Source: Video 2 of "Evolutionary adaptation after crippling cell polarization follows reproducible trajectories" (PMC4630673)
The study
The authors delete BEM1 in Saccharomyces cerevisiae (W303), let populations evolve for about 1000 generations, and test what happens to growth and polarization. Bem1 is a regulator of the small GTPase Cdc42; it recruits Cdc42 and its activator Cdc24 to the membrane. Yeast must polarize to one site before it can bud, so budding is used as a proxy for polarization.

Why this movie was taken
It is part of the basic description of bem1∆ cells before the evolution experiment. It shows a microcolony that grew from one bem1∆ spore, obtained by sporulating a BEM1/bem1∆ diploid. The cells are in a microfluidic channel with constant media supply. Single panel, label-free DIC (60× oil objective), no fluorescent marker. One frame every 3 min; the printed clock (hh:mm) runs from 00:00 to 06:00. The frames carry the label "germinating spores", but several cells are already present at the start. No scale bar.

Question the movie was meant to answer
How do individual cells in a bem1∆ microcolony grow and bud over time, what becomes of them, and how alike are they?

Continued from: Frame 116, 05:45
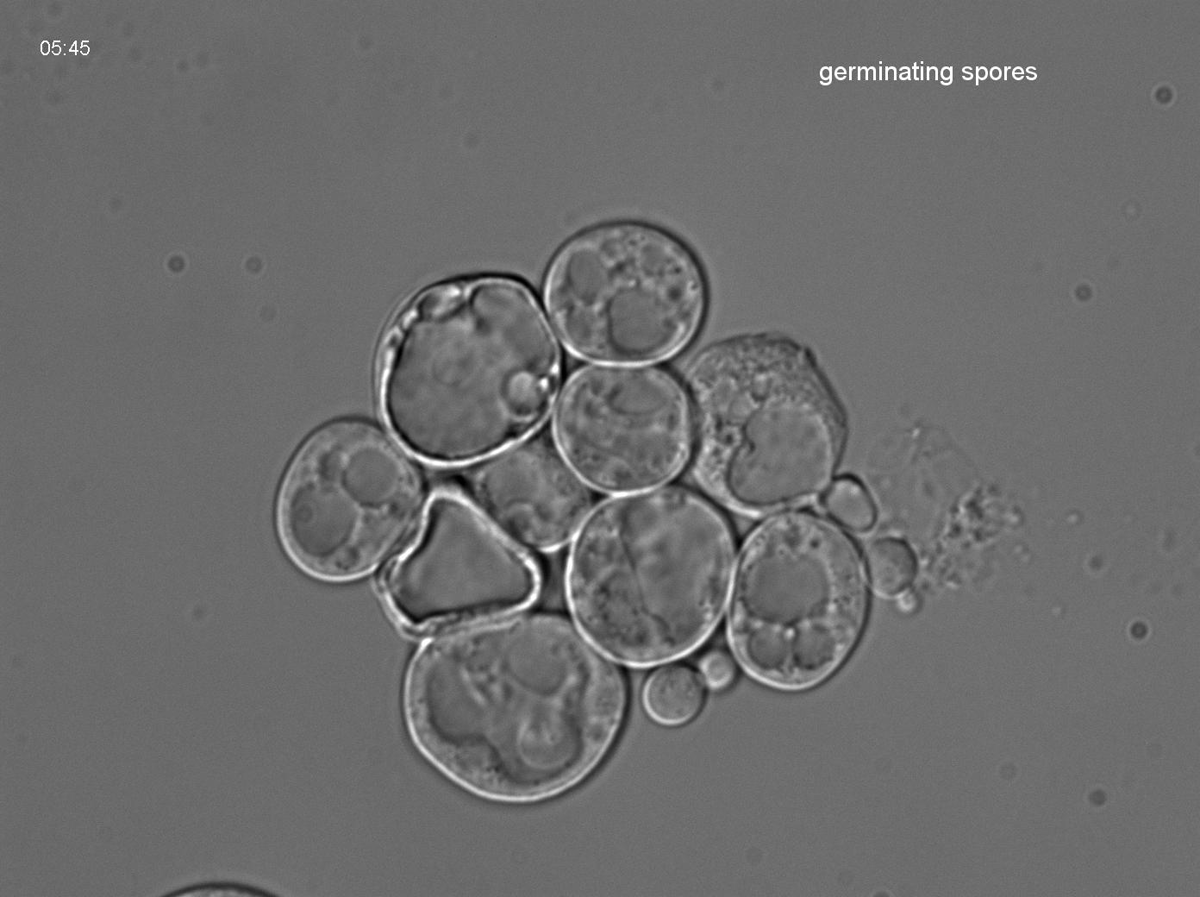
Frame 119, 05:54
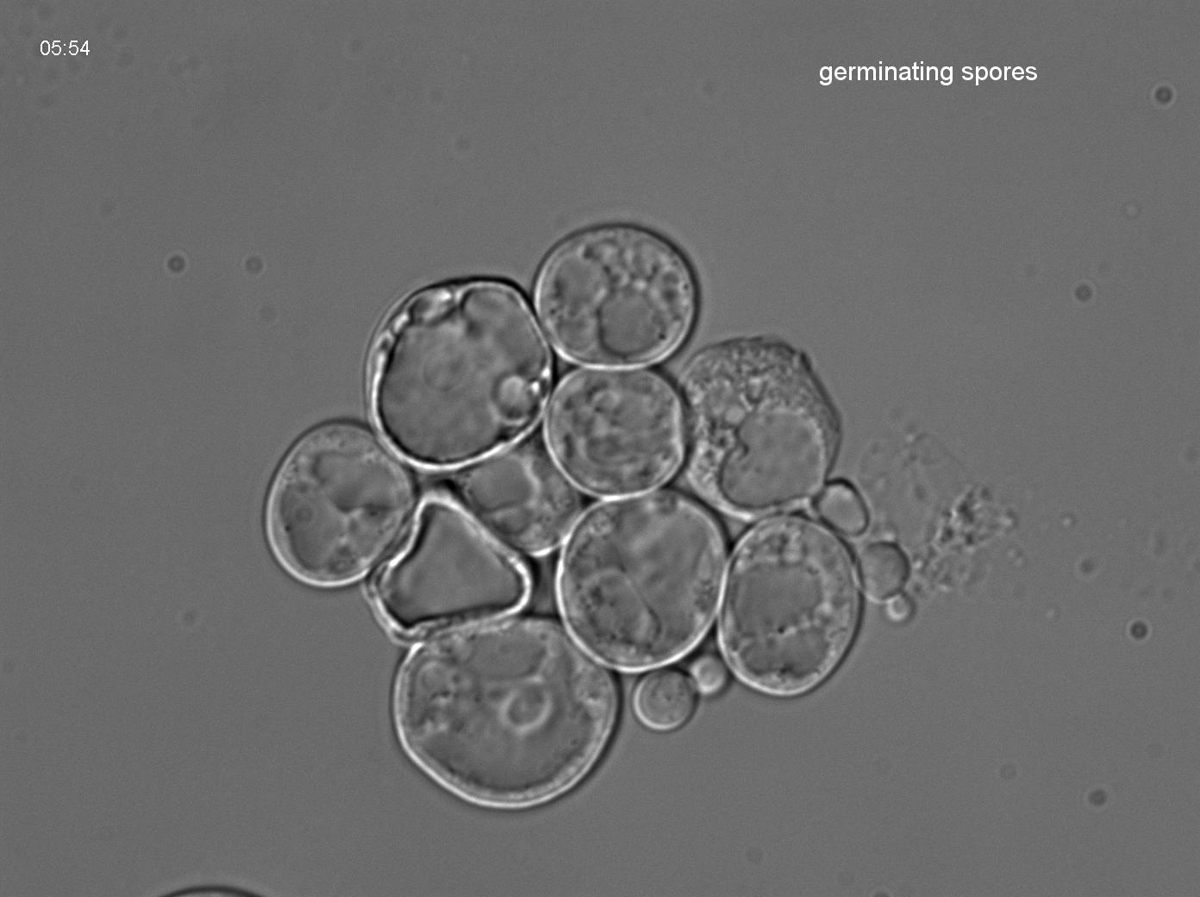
Vacuole fusion now spreads to cells whose vacuoles had stayed separate, while the freed daughter's bud keeps growing. In the oval body, the two lower vacuoles merge by 05:51, leaving one broad compartment beside the main one. In the flank bud, the upper vacuole joins a smaller one beside it by 05:54 into a broad, lobed compartment, while a faint boundary still divides it from the lower vacuole. Neither cell changes size noticeably, so membrane is being reorganised without matching growth. Fusion of this kind normally uses vacuolar SNAREs and the HOPS tether; its trigger here is unknown.

In the lowest cell, the lobed vacuole smooths out by 05:48 and fills more of the cell. This could reflect swelling that takes up slack membrane, though a focus shift may contribute. The body inside it goes from round to elongated and back to a smaller ring, as expected of a flexible vesicle tumbling in fluid.

No further cell dies. The freed daughter's bud gains roughly another tenth in width and now shows a clear rounded outline, so secretion there is focused and sustained.

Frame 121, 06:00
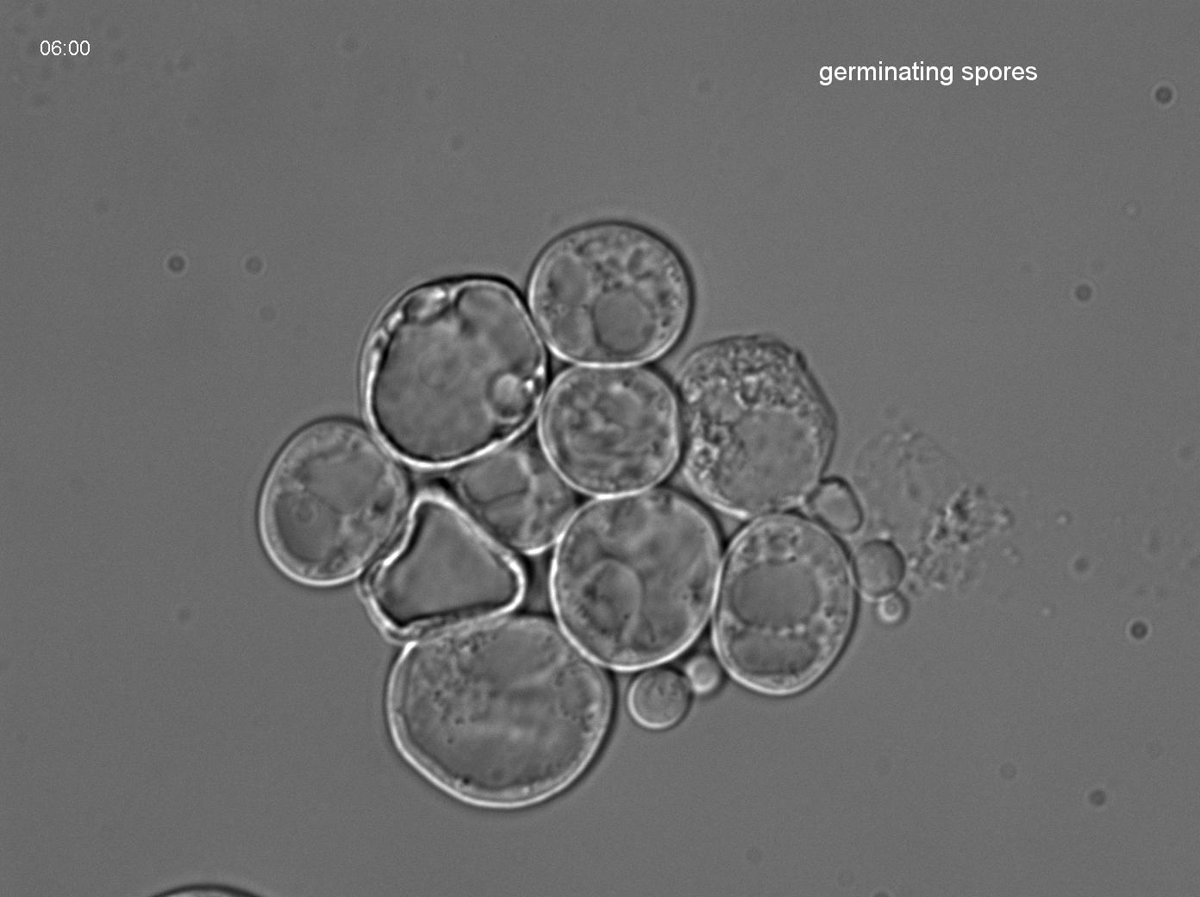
Most living cells end the movie unbudded while their vacuoles keep changing. The freed daughter carries a round bud about half its own width; the smallest cell's bud is not measurably growing. In the lowest cell, the membrane body is still distinct at 05:57 but gone by 06:00, and the vacuole's edge blurs. The cell keeps its size, so the body has probably moved out of focus or dissolved; vacuolar leakage is not excluded. In the flank bud, the broad upper compartment persists and its boundary with the lower vacuole sharpens, so only some of its vacuoles have fused. In the burst cell, the vacuole-like compartment loses its sharp margin, perhaps as its membrane finally fails.

Over six hours, closely related cells met very different fates. The smallest cell budded twice and its daughter almost certainly once, while several larger cells swelled without a visible bud. Three large cells died, two of them after making a bud. Without Bem1, polarization is therefore possible but unreliable; swelling may contribute to death, but the movie cannot prove it.

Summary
Budding requires Cdc42 to gather at one cortical site, which directs secretion into a bud. Without Bem1, these cells form that site only unreliably, while biosynthesis continues and unbudded cells swell. From 00:00 to 06:00 the lowest cell widens about 1.7-fold and the central cell about 1.4-fold, with no visible bud. The smallest cell is already budding at the start. It loses that bud, probably by separation, at 02:36, when a second is already emerging beside the neck. A large cell makes a flank bud at 01:45, which grows fast at first. A body enters the gap beside the central cell from about 04:03 and is a distinct small cell by 04:51; whether it is a new bud is unknown. The upper-left cell collapses by 04:36 and the flank bud's mother by 04:51; living neighbours then dent the mother's soft wall. The rightmost cell buds from 05:12 and bursts by 05:30. The freed daughter's outgrowth, first seen by 05:12, grows to about half its width by 06:00. Vacuoles remodel throughout.

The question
The movie answers this partly. Cells are very unlike: the smallest cell buds twice and its freed daughter almost certainly once (00:27, 02:51, 06:00), two large cells bud once (01:45, 05:12), and the other followed cells swell without a visible bud. In large cells buds grow well once started (02:27, 05:27), which points to site establishment as the main weakness; the smallest cell's buds slow early. Three large cells are lost, probably dead, two after budding (04:36, 04:51, 05:30). The flank bud survives its mother and keeps enlarging.

This is one colony over six hours, without a Cdc42 marker or a wild-type colony in the same field. In the authors' companion movie, a wild-type spore makes about 30 cell bodies in 20 h and a bem1∆ spore only three. Rates, the cause of delay and the cause of death remain open.

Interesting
1. The smallest cell and its daughter bud while larger relatives do not. A small cortex may make one Cdc42 cluster easier to sustain, or this lineage may have inherited more polarity factors. Confidence: low; few, related cells. Test: measure budding probability against birth size, with a Cdc42-GTP reporter.

2. Loss takes two forms: collapse inside a closed wall, and bursting beside a new bud. Plasma-membrane failure and wall failure may be separate routes. The lowest cell is among the largest yet ends intact, so size alone does not decide death. Confidence: moderate for two forms, low for causes. Test: propidium iodide, a wall stain, and osmotic support with sorbitol.

3. Several large cells replace many vacuoles with one folded compartment, as in the middle cell by 04:15. It could be fusion in response to stress or stalled division. That cell stays intact to 06:00, so it is not immediately fatal. Confidence: moderate for remodelling, low for cause. Test: FM4-64 and Vph1-GFP, with fusion mutants.

